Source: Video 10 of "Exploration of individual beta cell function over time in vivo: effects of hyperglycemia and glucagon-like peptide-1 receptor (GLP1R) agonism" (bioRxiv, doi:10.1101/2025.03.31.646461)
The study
The authors graft mouse pancreatic islets into the anterior chamber of the eye of host mice and image calcium in individual beta cells through the eye, returning to the same cells over several days, in normal and metabolically stressed hosts.

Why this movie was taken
It is the second session (day 1, 24 h after the first) on one islet in a wild-type male host on a high-fat-high-sucrose (HFHS) diet, about 21 weeks after grafting; the host is under isoflurane. Beta cells of the donor islet express the calcium sensor GCaMP6f (green, brighter when calcium rises). Magenta is presumably PA-mCherry, delivered by adenovirus and fluorescent in a random subset of cells, used as landmarks to find the same plane again. Single panel, one confocal plane, acquired at 3 Hz; blurred frames were removed, so the clock may jump. The printed clock runs from 0 to about 698 s. Scale bar 25 µm.

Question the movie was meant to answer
What calcium activity do the beta cells show in this session, and how is it distributed across the islet in space and time?

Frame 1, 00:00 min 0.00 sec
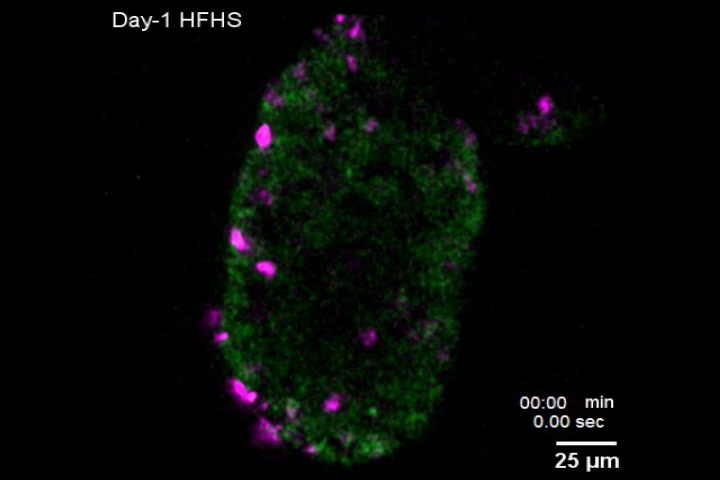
The beta cells of this grafted islet are electrically coupled glucose sensors, living in the eye of a high-fat-high-sucrose-fed host and, 21 weeks after grafting, presumably supplied by its vessels and blood glucose. Normally, glucose metabolism raises ATP, which closes K-ATP channels; the membrane depolarises, voltage-gated calcium channels open, and the calcium rise triggers insulin release. Connexin-36 gap junctions let neighbours share depolarisation, so in active islets calcium often rises in synchronised pulses or waves. The session asks whether these cells, under dietary stress and isoflurane (which can itself alter glucose and excitability), fire together, in local groups or alone.

At this instant the beta cells appear to be between calcium rises: GCaMP6f is dim and diffuse across the islet, with no cell or region standing out as strongly active. One frame cannot tell an interval between pulses from lasting silence. The signal is somewhat stronger toward the rim than in the core, but light loss through tissue or uneven sensor expression could produce that, so it is not yet evidence of regional activity. PA-mCherry marks scattered cells, mostly at the rim, where adenovirus probably reached most easily; they serve as positional landmarks and say nothing about calcium. A small cluster beside the islet carries both signals faintly.

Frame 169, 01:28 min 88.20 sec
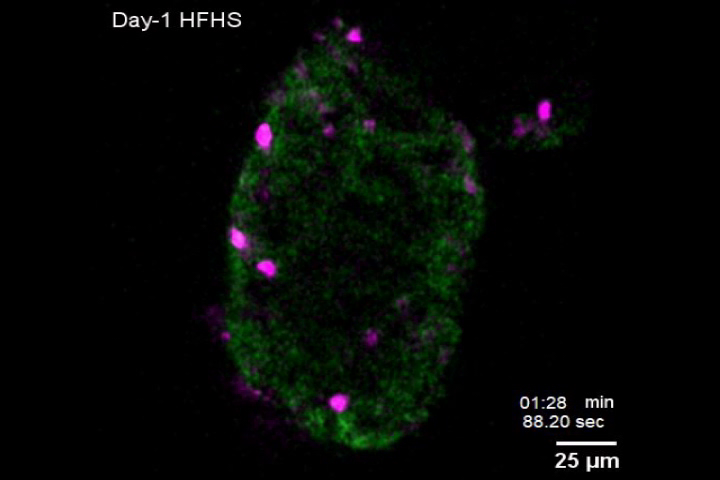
The beta cells stay at low calcium through these 88 seconds. No islet-wide pulse or travelling wave appears at samples about 1.5 s apart, so a shared rise of more than about two seconds did not occur. In active islets, slow calcium oscillations take minutes, so this could still be one long silent phase. Low blood glucose is the least likely reason, because HFHS-fed hosts with eye grafts read about 12 to 14 mM under isoflurane [PMC8397709] and isoflurane itself causes severe hyperglycaemia in mice given oral glucose [PMC4908499]. Isoflurane acting on the beta cells, or diet-altered excitability, could hold them quiet; the movie cannot separate these.

GCaMP6f is brighter at the lower pole than in the core from the start and does not pulse there, so this is not local activation. PA-mCherry does not report calcium, yet the labelled cells along the lower-left rim fade while one near that pole brightens. The host's eye has probably moved, perhaps with breathing, bringing a different depth of islet, and so partly different cells, into the plane.

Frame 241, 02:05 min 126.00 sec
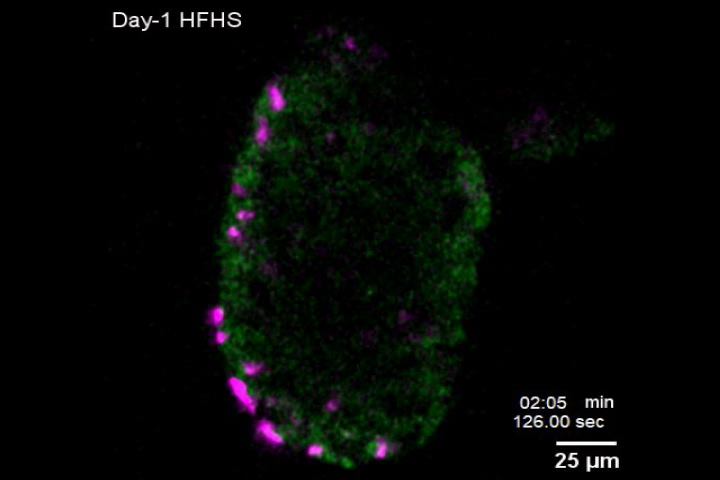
The beta cells remain at low calcium past two minutes: GCaMP6f stays dim across the core and rim, with no pulse spreading between neighbours at samples about 1.5 s apart. A gap-junction-coupled rise that crossed the islet should show at almost any depth, so moderate movement of the plane is unlikely to hide one. Weak firing of single cells could still be missed. The cells are probably still below the threshold for sustained depolarisation, or in a long silent phase between slow oscillations.

The lower pole stays brighter in GCaMP6f than the core throughout, without rising and falling as active cells would, which suggests higher sensor expression or better light access. PA-mCherry cells along the lower-left rim return, then wax and wane while a cell just inside the left rim does the opposite, so the tissue is probably moving back and forth, perhaps with breathing. The upper right flank shows no clear net change in GCaMP6f, so local calcium activity is not established.

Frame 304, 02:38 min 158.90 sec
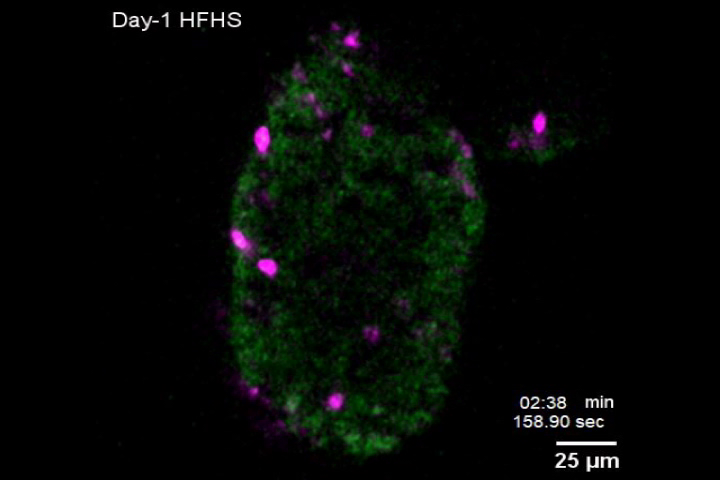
The beta cells remain at low calcium past two and a half minutes, and the quiet now appears to extend through more than one layer of the islet. PA-mCherry cells along the lower-left rim fade while cells just inside the left rim and near the lower pole brighten, so the plane is passing through partly different beta cells. GCaMP6f is still dim and diffuse among them, with no pulse passing between neighbours. If coupled cells were in a sustained rise, it should appear in at least one of these layers, so the silence is probably shared, although weak single-cell firing could be missed.

The lower-pole GCaMP6f patch keeps much the same strength, whether or not the lower-left landmarks are in plane, and shows no pulse. That favours expression or light access over local activation. The upper right flank holds steady while PA-mCherry cells there come and go, so it too gives no evidence of an active group.

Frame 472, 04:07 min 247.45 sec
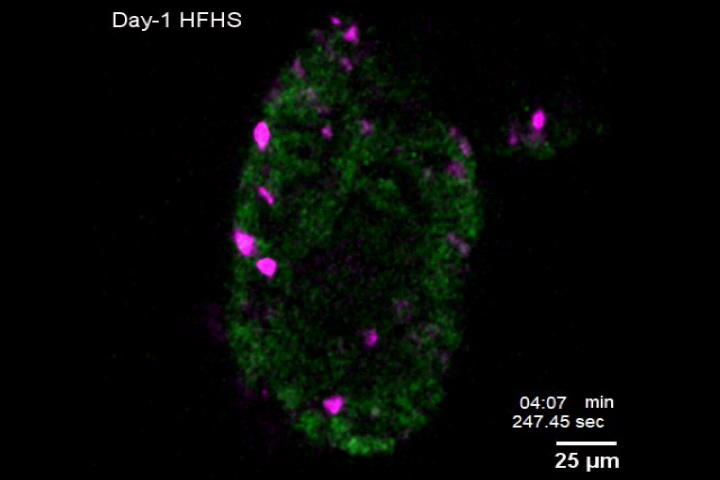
The beta cells remain at low calcium past four minutes, which makes a pause between ordinary oscillations less likely. In the previous day's session this same islet, in the same HFHS host, fell quiet for about a minute before rises resumed in its flanks, typically about 20 s apart. Here four minutes pass with none. A longer silent phase remains possible, but shared subthreshold drive now seems the likelier reading. Anaesthesia and diet remain possible causes, although low glucose is not favoured.

GCaMP6f in the core is slightly brighter near 173 s, dimmer from 189 to 217 s, then brighter again. A PA-mCherry cell inside the left rim appears and disappears on the same schedule, so the plane is probably moving between cell layers rather than the cells pulsing together.

A small elongated cell beside the PA-mCherry cell of the lower pole brightens for one sample at 167 s while that landmark holds. It could be a lone beta cell firing, but it is faint and could be a thin cell clipping the plane. The lower-pole patch persists without a clear rise and fall, so it could reflect higher sensor expression, better light access or steadily raised calcium.

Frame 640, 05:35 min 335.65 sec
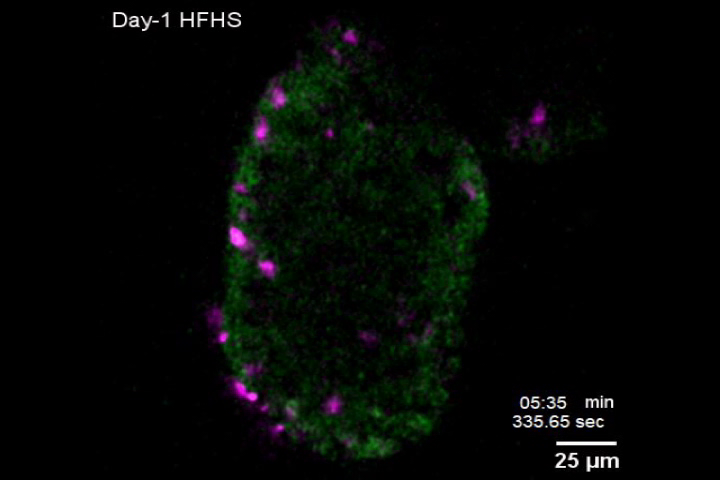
The beta cells still show no coordinated calcium rise past five and a half minutes, which strengthens the case for shared subthreshold drive. Core GCaMP6f dims toward 291 s, recovers by 305 to 321 s and dims again at 335 s, but this is probably not a slow oscillation. A PA-mCherry cell inside the left rim follows the same course, while the lower-left rim cells do the reverse, so the plane is passing through different cell layers. The islet is wider when its core is dim, about 107 µm across at 291 and 335 s against 100 µm at 305 and 321 s. That suggests a deeper section with more tissue absorbing light above the core.

The lower-pole patch persists without pulsing, which favours expression or light access over steadily raised calcium. One cell at the upper right flank carries both signals near 305 s and has faded by 321 s. A brief single-cell calcium rise is possible, but its PA-mCherry dims too, so it probably left the plane.

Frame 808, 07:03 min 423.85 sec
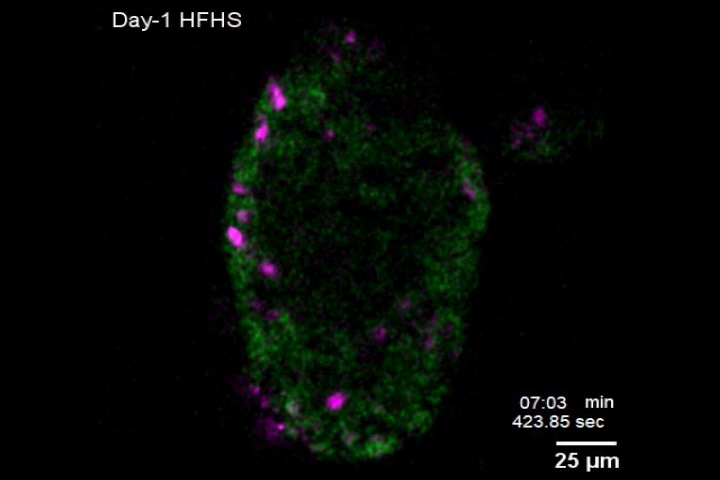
The beta cells remain at low calcium past seven minutes, and matching views now support this more directly. Almost the same PA-mCherry cells are in plane at 336 and 380 s, and another set matches at 366 and 410 s. GCaMP6f is similarly dim within each pair, so these beta cells show no clear net calcium change over about 44 s, and samples about 1.5 s apart show no shared pulse in between.

A spot about 6 µm across near the upper pole brightens in GCaMP6f at 348 s and again at 395 s, each time for one sample. The magenta signal rises with it both times, so a doubly bright cell entering the plane is likelier than a calcium spike.

The islet appears indented at its upper flank at 350 s and at its waist at 394 s, but it is probably not contracting: movement during the scan would join tissue from different depths in one image. At 424 s the upper islet still matches 336 s, while the lower third shows other PA-mCherry cells and brighter GCaMP6f, so that brightness is probably not a local wave. Different parts of one frame can come from different depths, which weakens regional comparisons.

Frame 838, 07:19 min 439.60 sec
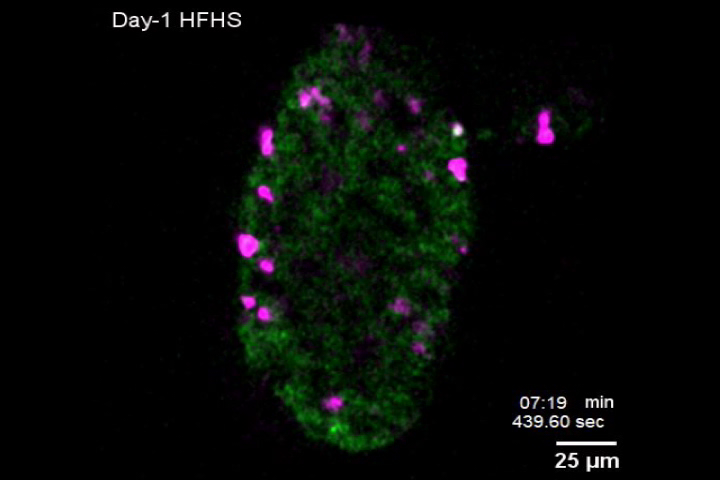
The beta cells remain at low calcium, with no coordinated rise by 440 s. In the upper and middle islet, similar sets of PA-mCherry cells return at 424, 427, 435 and 436 s with GCaMP6f similarly dim, so these cells show no net change over about 12 s. The core brightens by 440 s, but most landmarks change with it and the islet narrows, making a shallower, better-lit layer likelier than a synchronised pulse.

One small cell at the upper right flank is strong in both signals at 432 s, absent at 435 and 436 s, and back at 440 s. Each appearance comes with other landmarks from that layer, so its coming and going is probably movement, as suspected for the similar cell near 305 s. Its strength could mean high sensor expression, raised calcium or autofluorescence.

A cell-sized GCaMP6f spot at the lower pole at 440 s could be a lone beta cell firing, but landmarks nearby have changed too, so this remains only a candidate.

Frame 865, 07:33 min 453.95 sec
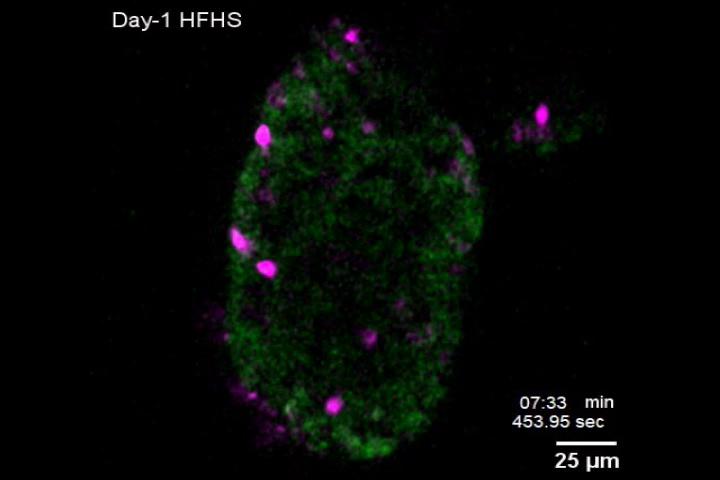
The beta cells remain at low calcium past seven and a half minutes, with no rise spreading between neighbours. The upper islet offers another matched comparison: almost the same PA-mCherry cells are in plane at 440, 443 and 449 s with similarly dim GCaMP6f, so those cells show no shared net change over about 9 s. The core is dimmer by 454 s, but many landmarks have gone and the islet is wider, as in the earlier, probably deeper sections, so this is unlikely to be falling calcium.

The lower-pole GCaMP6f spot has faded by 443 s, but the PA-mCherry cell beside it left the plane at 441 s and then returned, so movement explains the loss as well as firing does. At 452 s a small elongated cell beside that PA-mCherry cell is bright for one sample, as at 167 s, again too weakly to call firing. The doubly bright upper-right cell again vanishes and returns with the landmarks beside it, supporting movement.

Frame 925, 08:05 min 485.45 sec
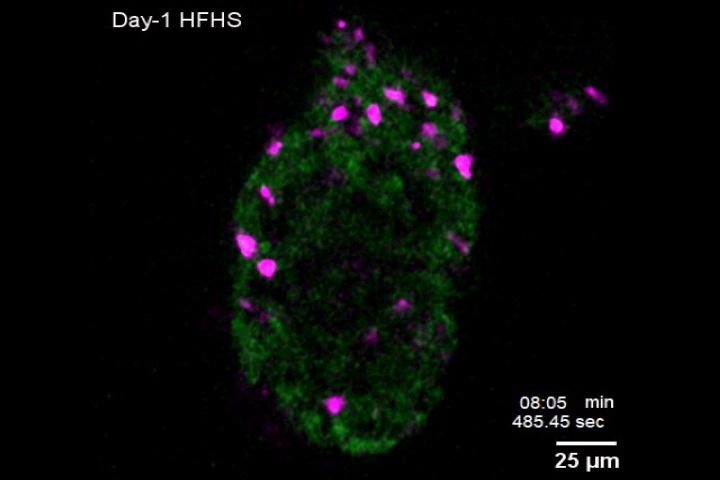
The beta cells stay at low calcium past eight minutes, and the longer matched comparisons extend the case for shared quiet. Nearly the same PA-mCherry cells are in plane at 454 and 474 s, and another set recurs at 470 and 481 s; GCaMP6f is dim in both pairs, with no rise spreading between neighbours. By 485 s many PA-mCherry cells from another layer fill the upper islet, yet the landmarks of the middle and lower islet largely match 454 s, where GCaMP6f shows no clear net change over 31 s. The upper region's altered signal therefore cannot be read as local activation.

The small elongated cell beside the lower-pole PA-mCherry cell brightens again at 471 and 482 s. Each time it fades by the next sample while nearby landmarks look alike. Repeated brief firing of one beta cell is possible, but a thin cell crossing the plane is not excluded.

A rounded group in the upper core stands out at 481 s and is still discernible at 485 s, partly bordered by a dark curved gap. The gap could be an unlabelled capillary or cells lacking the sensor. The group is too faint, and the plane too unstable, to call it a firing cluster. The lower-pole patch also persists without a convincing pulse, still favouring expression or light access.

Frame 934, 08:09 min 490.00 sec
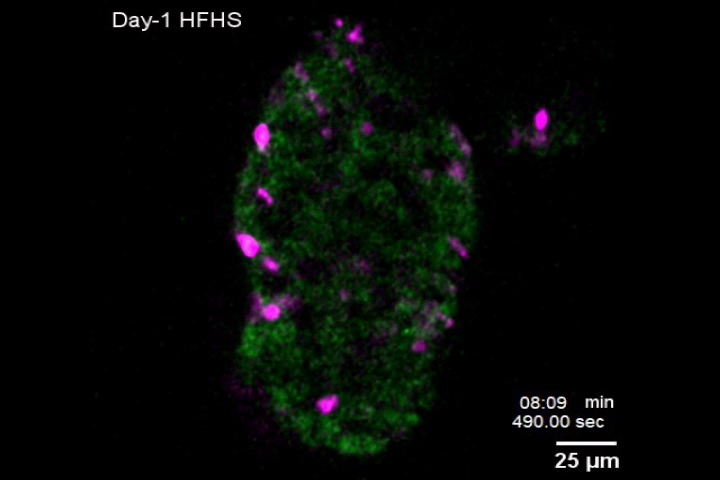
The beta cells remain at low calcium past eight minutes, with no pulse spreading through the islet. The lower half keeps the same PA-mCherry cells from 485 to 489 s, and the upper half keeps its own set from 487 to 490 s. GCaMP6f stays dim in both, so neither population shows a shared rise over about 3 s. This short match adds little about slow oscillations but does argue against a fast coupled wave at this moment.

The beta cells below the left waist look brighter in GCaMP6f at 490 s. A PA-mCherry cell absent at 489 s appears just above them and nearby landmarks shift, so other cells have probably entered the plane rather than a local group firing.

The rounded group in the upper core fades by 487 s, as the landmarks above it change, and is a faint rounded outline again by 490 s. That favours a fixed cell cluster seen at varying depth over an active group.

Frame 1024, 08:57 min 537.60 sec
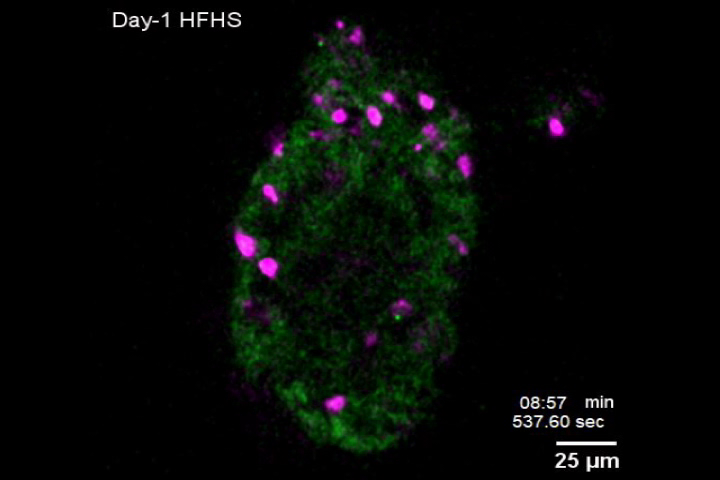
The beta cells remain at low calcium, and this interval gives the closest look yet at one largely stable population. From 498 to 538 s nearly the same PA-mCherry cells mark the middle and lower islet, apart from single-sample excursions, and their neighbours' GCaMP6f stays dim at samples about 1.5 s apart. A coordinated rise lasting more than about two seconds should have shown; weak single-cell firing could still be missed. Subthreshold drive remains the likelier explanation, although a long silent phase is still possible.

The brightness below the left waist eases by 498 s as the PA-mCherry cell above it leaves, supporting movement over local firing. The rounded upper-core group and its dark gap recur at 514 and 521 s without a clear pulse, consistent with fixed anatomy. The doubly bright upper-right cell peaks at 506 s in both signals, as another layer fills the upper islet, again fitting movement. Pinpoint GCaMP6f specks at 538 s are far smaller than a cell, so probably noise or debris, not beta-cell firing.

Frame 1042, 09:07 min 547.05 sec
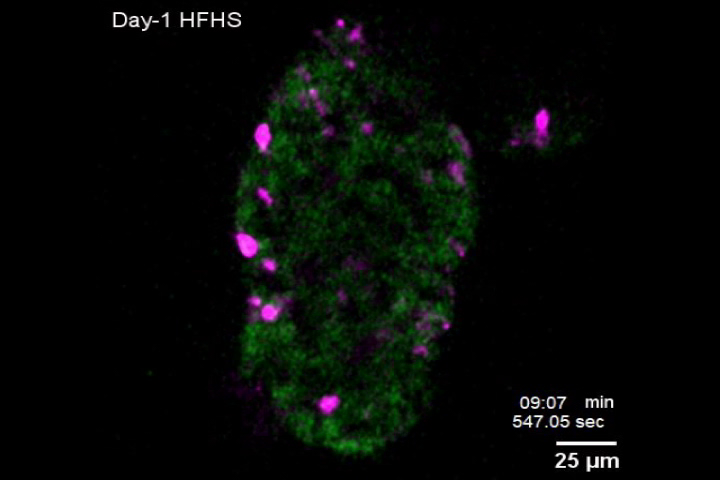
The beta cells remain at low calcium past nine minutes, and one short stretch is stable across the whole islet. From 539 to 545 s nearly the same PA-mCherry cells stay in plane from pole to pole, and GCaMP6f is equally dim at samples about 1.5 s apart. A shared rise lasting a few seconds should therefore have shown at every depth in view, though briefer single-cell spikes could still be missed. The middle and lower population followed since 498 s has now stayed quiet for about 47 s, which fits drive below the firing threshold.

The rounded upper-core group and its dark curved gap persist without a pulse, again consistent with fixed anatomy. The doubly bright upper-right cell weakens at 542 and 547 s as the PA-mCherry cell below it also dims, so movement still explains its flicker. At 547 s GCaMP6f is patchier below the waist, but new PA-mCherry cells appear there together, as near 490 s, so different cells have probably entered the plane.

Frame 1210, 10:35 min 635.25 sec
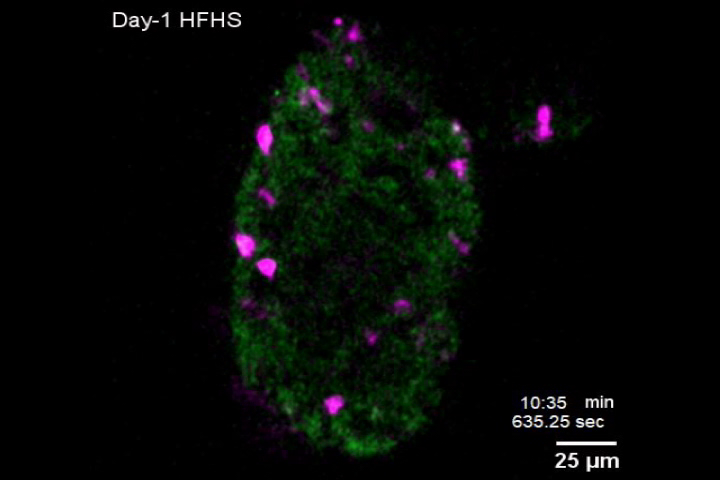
The beta cells remain at low calcium past ten and a half minutes, and one population now keeps returning across the whole islet for 74 s. From 561 to 635 s the same PA-mCherry cells are in plane from pole to pole at most samples, with brief excursions such as those through the waist near 573 to 578 and 617 to 622 s. GCaMP6f stays dim throughout, varying by only a few percent, so no shared rise of more than about two seconds occurred. The case for shared drive below the firing threshold is stronger.

Near 564 s a cell-sized spot at the upper left pole, with a shorter streak above it, becomes strongly bright in GCaMP6f, more than twice the surrounding level, and is gone by the next sample. The upper islet shows another layer's PA-mCherry cells in that sample alone. Two earlier views of a similar layer, at 485 and 538 s, lack the brightness, which makes a local calcium rise possible. The layers do not match closely enough to exclude a different, brighter cell.

The lower-pole patch stays bright without pulsing, which fits expression or light access, although steadily raised calcium is not excluded. The small elongated cell beside its PA-mCherry cell flickers once more near 573 s. The doubly bright upper-right cell keeps varying in both signals together, so small depth shifts still explain it.

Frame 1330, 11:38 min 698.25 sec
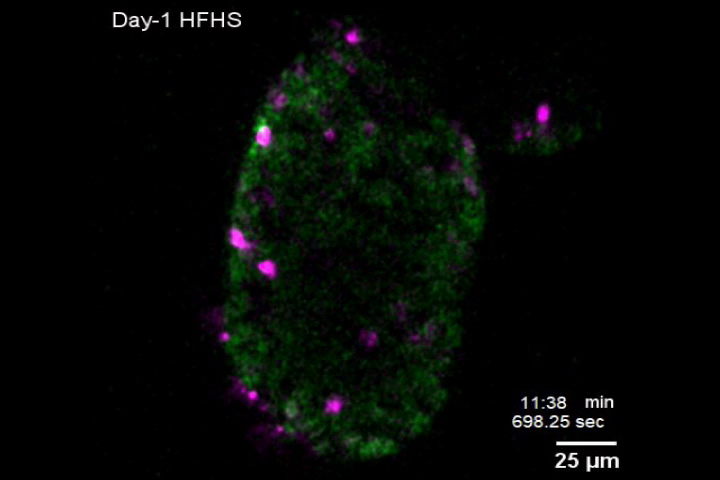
One beta cell, or a small group, at the upper left rim fires briefly twice, the clearest calcium activity in this movie. At 664 s GCaMP6f beside the PA-mCherry cell there rises to about two and a half times its usual level, has lost most of that by 665 s and is back to baseline by 667 s. It rises again at 698 s, having been at baseline 1.7 s earlier, and a thin streak now runs along the rim while more distant beta cells stay dim. The PA-mCherry landmarks match many quiet views before and between these events, and none of those reaches such brightness, so movement is a poor explanation.

The first event lasts only about 3 s, too short for a slow oscillation and more like a brief burst of calcium entry. The cell could be more excitable than its neighbours or receive a local input, with coupling to silent neighbours probably limiting spread. The clip ends before the second event decays.

A bright patch at the lower pole near 660 s is less certain, because the landmarks there shift in the same sample. Elsewhere the core dims by 687 s as the lower-left rim landmarks return, again fitting a deeper section. The session thus shows widespread quiet with no coordinated wave, probably reflecting subthreshold drive, broken by rare local flashes.

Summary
The grafted beta cells are glucose sensors: glucose metabolism closes K-ATP channels, depolarisation admits calcium, and gap junctions can spread that excitation. Here GCaMP6f stayed dim and diffuse for nearly 12 minutes, with no islet-wide pulse or travelling wave at samples about 1.5 s apart. The host's eye movement carried different cell layers through the plane, so most apparent brightening changed together with the PA-mCherry landmarks. The best evidence for quiet comes from the stable stretches: 498 to 538 s in the middle and lower islet, 539 to 545 s across the whole islet, and most of 561 to 635 s from pole to pole. Against this quiet, one cell or a small group at the upper left rim flashed at 664 s for about 3 s and again at 698 s. The sensor and graft can report activity: in the sessions one day earlier and six days later, GCaMP6f in the same islet rose severalfold, in local and spreading rises that typically came about 14 to 23 s apart. The likeliest reading is therefore a state of weak drive across most cells in this session. Glucose was not shown, but HFHS-fed hosts imaged this way read about 12 to 14 mM [PMC8397709], so low glucose is not the favoured cause. Volatile anaesthetics suppress insulin secretion in patients, possibly by hindering K-ATP closure [PMC9937792]; anaesthesia, diet or a long silent phase could contribute.

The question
The movie answers this largely. The beta cells show widespread low calcium, with no coordinated rise in space or time; the whole-islet signal varied by only a few percent while the plane was steady. Clear activity is confined to the upper left rim, at 664 and 698 s. The same PA-mCherry landmarks are in plane in dozens of views without this brightness, which favours a real calcium change over movement or fixed sensor expression. The second flash may spread a little along the rim, but the clip ends. Local brightening at the upper left pole near 564 s and at the lower pole near 660 s came with a shift of plane and stays uncertain. Weak single-cell spikes could be missed, and moving depth prevents a count of active cells.

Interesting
First, the rim cell that flashes twice could be a more excitable beta cell, or one under a local nerve or vascular input, acting while its neighbours are held silent. I have high confidence in the change and low confidence in its cause. Longer recording with fast volumetric imaging, then raised glucose or a gap-junction blocker, would show whether it keeps firing and whether it can recruit neighbours.

Second, the near-silence lies between two active sessions of the same islet, so lasting damage to the graft or loss of sensor is unlikely. In other HFHS-fed mice grafted islets lost nearly all coordinated activity over ten weeks although glucose stayed high [PMC8397709], but here the activity is back within a week. Measuring blood glucose and anaesthetic depth in each session would show whether the state of the host sets the islet's activity.

Third, a small elongated cell near the lower pole brightens for single samples, for example at 167, 471, 482 and 573 s, while nearby landmarks look alike. It may be a lone beta cell firing, or a thin cell crossing the plane; I have low confidence. The lower-pole patch beside it stays bright without pulsing, so higher sensor expression or better light access is likely there. A calcium-independent reference in every beta cell would separate these.

